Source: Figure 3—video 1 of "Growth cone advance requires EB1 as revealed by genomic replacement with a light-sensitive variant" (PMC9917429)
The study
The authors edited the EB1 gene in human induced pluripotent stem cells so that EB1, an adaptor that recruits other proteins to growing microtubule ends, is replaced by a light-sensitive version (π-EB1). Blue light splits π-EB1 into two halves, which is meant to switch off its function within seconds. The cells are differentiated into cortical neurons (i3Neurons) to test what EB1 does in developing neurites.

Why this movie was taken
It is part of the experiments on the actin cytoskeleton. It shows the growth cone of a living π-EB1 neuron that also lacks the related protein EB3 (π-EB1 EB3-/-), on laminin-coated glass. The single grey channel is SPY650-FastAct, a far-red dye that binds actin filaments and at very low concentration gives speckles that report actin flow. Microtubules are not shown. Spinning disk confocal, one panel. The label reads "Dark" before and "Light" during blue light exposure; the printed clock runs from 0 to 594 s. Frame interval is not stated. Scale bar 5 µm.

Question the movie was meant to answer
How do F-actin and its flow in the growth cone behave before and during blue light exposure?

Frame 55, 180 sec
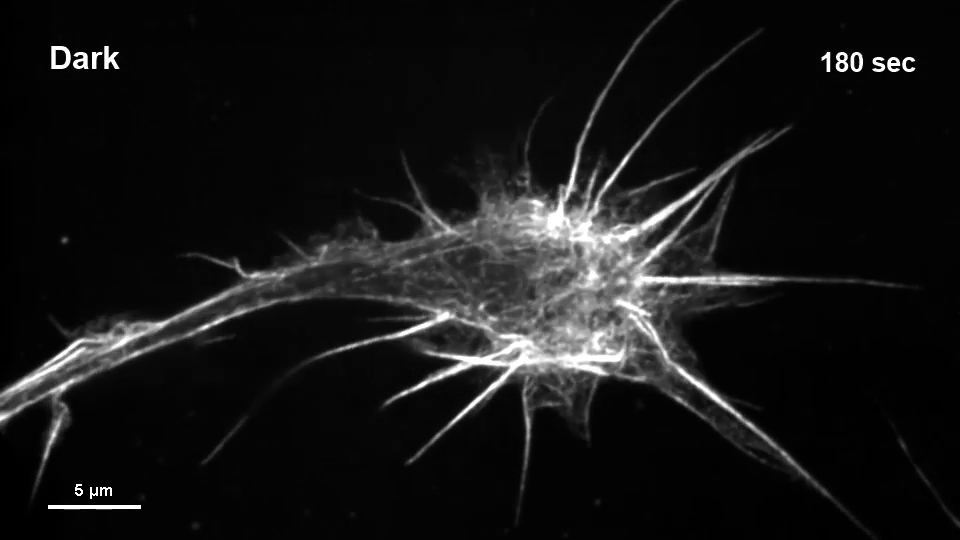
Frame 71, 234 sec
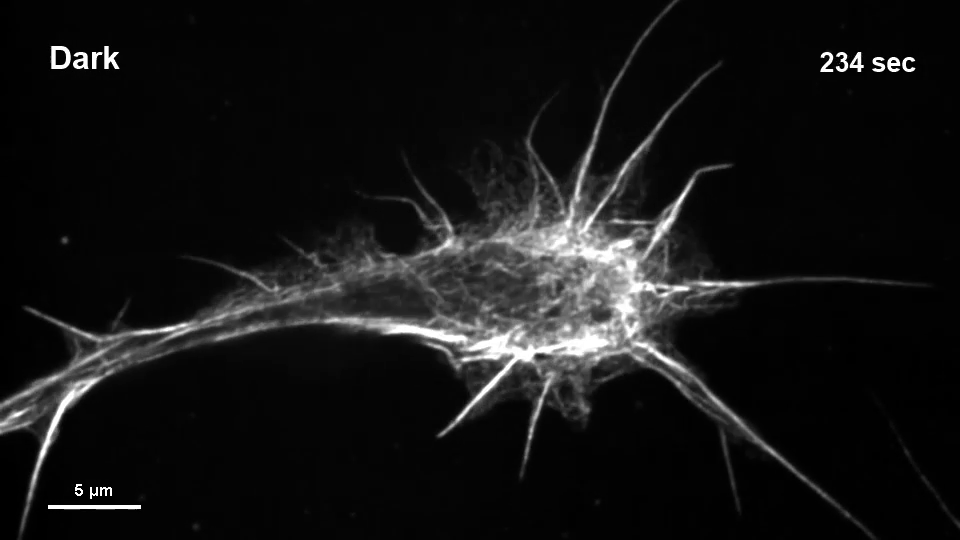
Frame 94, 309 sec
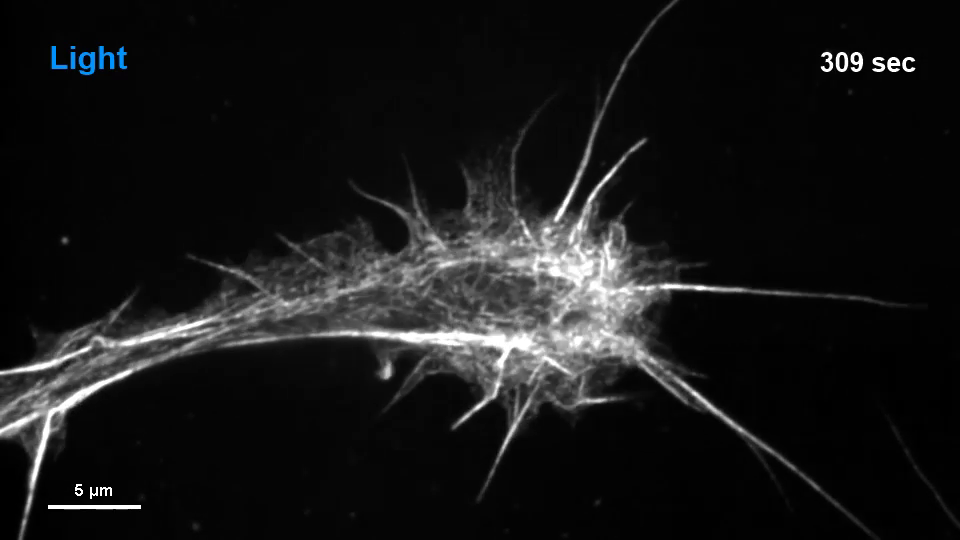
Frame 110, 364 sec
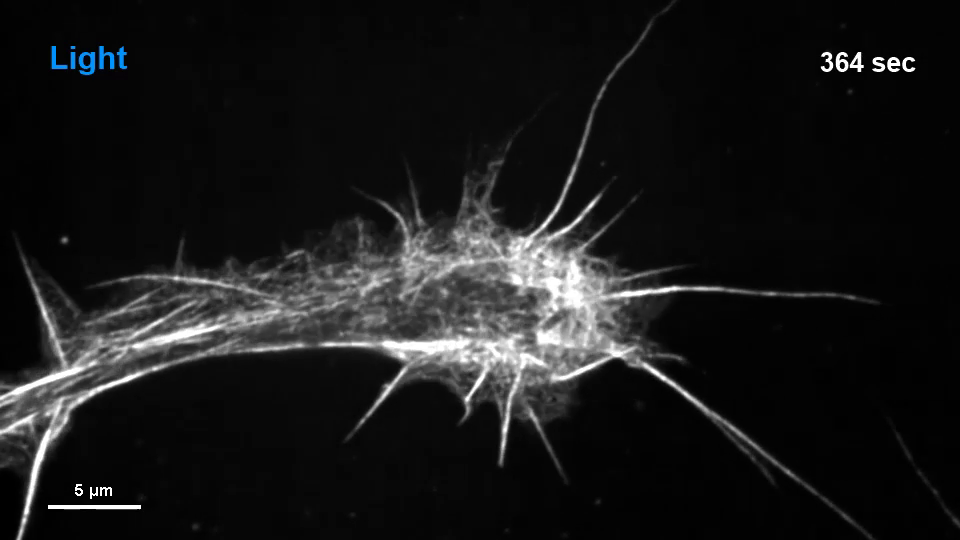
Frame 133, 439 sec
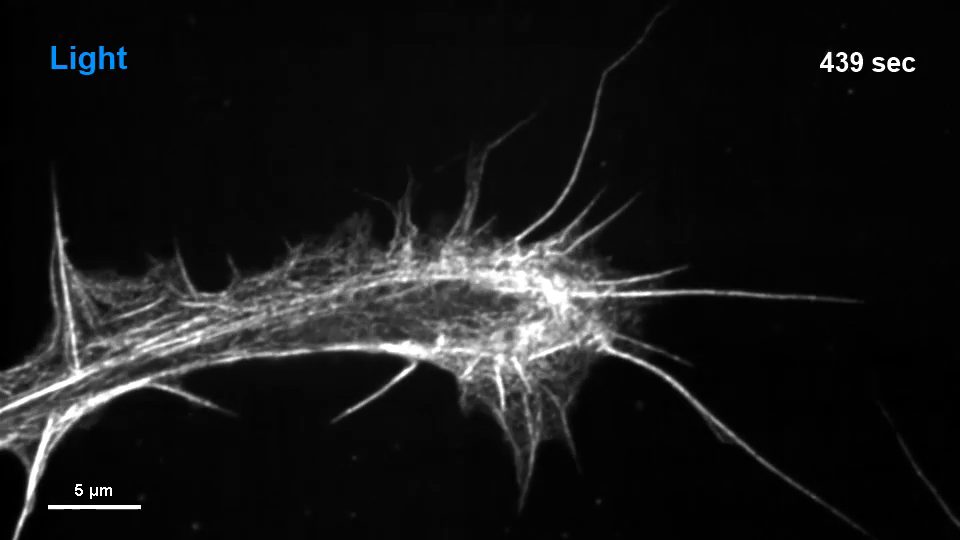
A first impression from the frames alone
Collapsed filopodia become a long-lived border cable; that flank goes quiet and lies on the inside of the neurite's bend. Seen: buckled side filopodia straighten into transverse bars (frames 46-56), and the trailing filopodium folds onto the neck (frames 62-67). One bright cable then lines that edge to the end. Along the cable the edge is smooth and makes few protrusions, while the opposite edge fills with veil and filopodia. The neck, nearly straight at the start, becomes an arch with the cable on its inner side. This asymmetry appears in the dark. Established: filopodial actin can be recycled into contractile arcs, and high myosin II tension often suppresses protrusion locally. Inference: failed filopodia may be reused as a one-sided contractile element that bends the neurite and confines protrusion to the other side, linking filopodial loss to steering.

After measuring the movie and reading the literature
Folding filopodia line one growth cone edge
In the one nerve growth cone that could be examined, a few finger-like filopodia folded back and came to lie along one edge as a bright actin line; the bend began before that line formed but part of it coincided with the folding, and nobody has tested whether the line pulls on the neurite or quiets that edge.

What is missing comes first. This is one cell in the only actin movie. Myosin, adhesion, z stacks and laser cutting are absent, so cause is untested, and the order of events gives a mixed answer.

The first reader saw failed side filopodia become a bright cable along one border and proposed that it bends the neurite and confines protrusion to the other side.

The folding is real: about four bundles. Two lower-right filopodia lose focus at their tips and curl, then bars lie across the cone base. The longer bar, about 11 µm, is sharp at one end and comes into focus at the other as it overshoots the cone, so for this one I infer a flip through z. The trailing filopodium and a neighbour kink and fold onto the neck. A lasting edge line follows: brightness at x=320-420 px jumps from 58-76 to 201 by 210 s and stays high, though it is patchy and fades at the cone base.

Bending starts first. The neck-to-cone angle rises from 14 to 23 degrees by 120-140 s, before bar or line, and then shows no trend. Against my reading, lower-edge curvature rises from 0.022 to 0.036 per µm before the neck line, peaks at 0.057 as it appears, and settles at 0.038; three of five windows keep a raised value, two do not. The cone also moved another 1.4 µm that way afterwards. Merging filopodia disturb the contour, so a contribution from the line is neither shown nor excluded.

Quieting is equally mixed. Late on, the lower neck edge moves about a quarter as much as the upper, but it was already fairly still, and the upper edge became livelier. Brighter lower-neck stretches moved more, not less; including the cone the late correlation turns negative. At the cone base area gain is equal, yet the upper side has more residual protrusion.

All of it starts in the dark, so blue light is not the trigger. Figure 3A shows bright concave borders in one control and one edited cell, and a control neurite arches too. The paper quantifies flow only.

The nearest opened paper is 'fold collapse' in NG108-15 cells, where kinked filopodia build an actin-rich barrier at the rim. What remains new is small: a one-sided, partial case in a moving human growth cone, with one apparent flip. My reading, about 60%, is folding onto the edge of a neck already bending; a contractile cable keeps about 18%.

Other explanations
1. First reader's: recycled filopodia form a contractile cable that bends the neurite and suppresses protrusion. For: curvature peak coincides with line onset and stays raised in 3 of 5 windows; late brightness-movement rho -0.39 when the cone is included; more residual protrusion on the other side at the cone base. Against: angle rises first and then shows no trend; curvature starts rising before the neck line and relaxes while it persists; brighter lower neck moves more; equal area gain at the cone base. No myosin or cutting data. About 18%; a small contribution to bending after the start is not excluded.
2. New bundle polymerised along the edge. For: bar appears within about 10 s. Against: blurred end, overshoot, earlier lifted filopodia. About 10% for that bar; the trailing filopodium is seen folding.
3. Optical or dye effect: edge thickness, saturation, or FastAct (jasplakinolide derivative) stabilising bundles. For: saturation; the paper blames bleaching for apparent actin relocalisation. Against: discrete filopodia enter the line. About 12% for the line's persistence.
4. Blue light: excluded as trigger (all starts in the dark). The edited EB3-/- background is not excluded, with no control actin movie.

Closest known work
Nearest: PMC3705140 (opened in passages), NG108-15 'fold collapse'. Same: filopodia move sideways, merge, kink into straight segments and fold onto the outline, leaving an actin-rich barrier; myosin suggested. Differs: whole-cone collapse with a stationary centre and no z structure. Left as new here: one-sided and partial, in one human iPSC neuron whose cone keeps moving, with one apparent flip through z.
PMC2910478 (opened in passages): melanoma lateral filopodia linked to myosin II, arcs and turning; one-sided lateral filopodia accompany turning to the opposite side. No neurite.
PMC9068697 (opened in passages): growth cone filopodia kink where fascin bundles meet cofilactin; no border line.
PMC8960877 (opened in passages): filopodia sweep in 3D, buckle and coil by twist; mostly non-neuronal.
PMC7563147, PMC7565476, PMC6275320 (search listings only, not opened).

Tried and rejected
First quadratic fit contaminated by filopodia; redone with outlier rejection on a more strongly opened contour, which still showed a rise. Midline traced through the cone: path cuts through the cone; bend 20-25 deg from 20 s, no step at the line, but 31 deg at 540-560 s. Residual protrusion area: lower neck falls from 8-12 to 0.3-1 µm2 as the trailing filopodium merges, then returns to 1.3-3.0, similar to the upper side; undercounts broad veils. Edge movement ignores thin filopodia. Fixed-row ridge contrast for the bar was uninformative. Two scripts gave no output and were rerun.

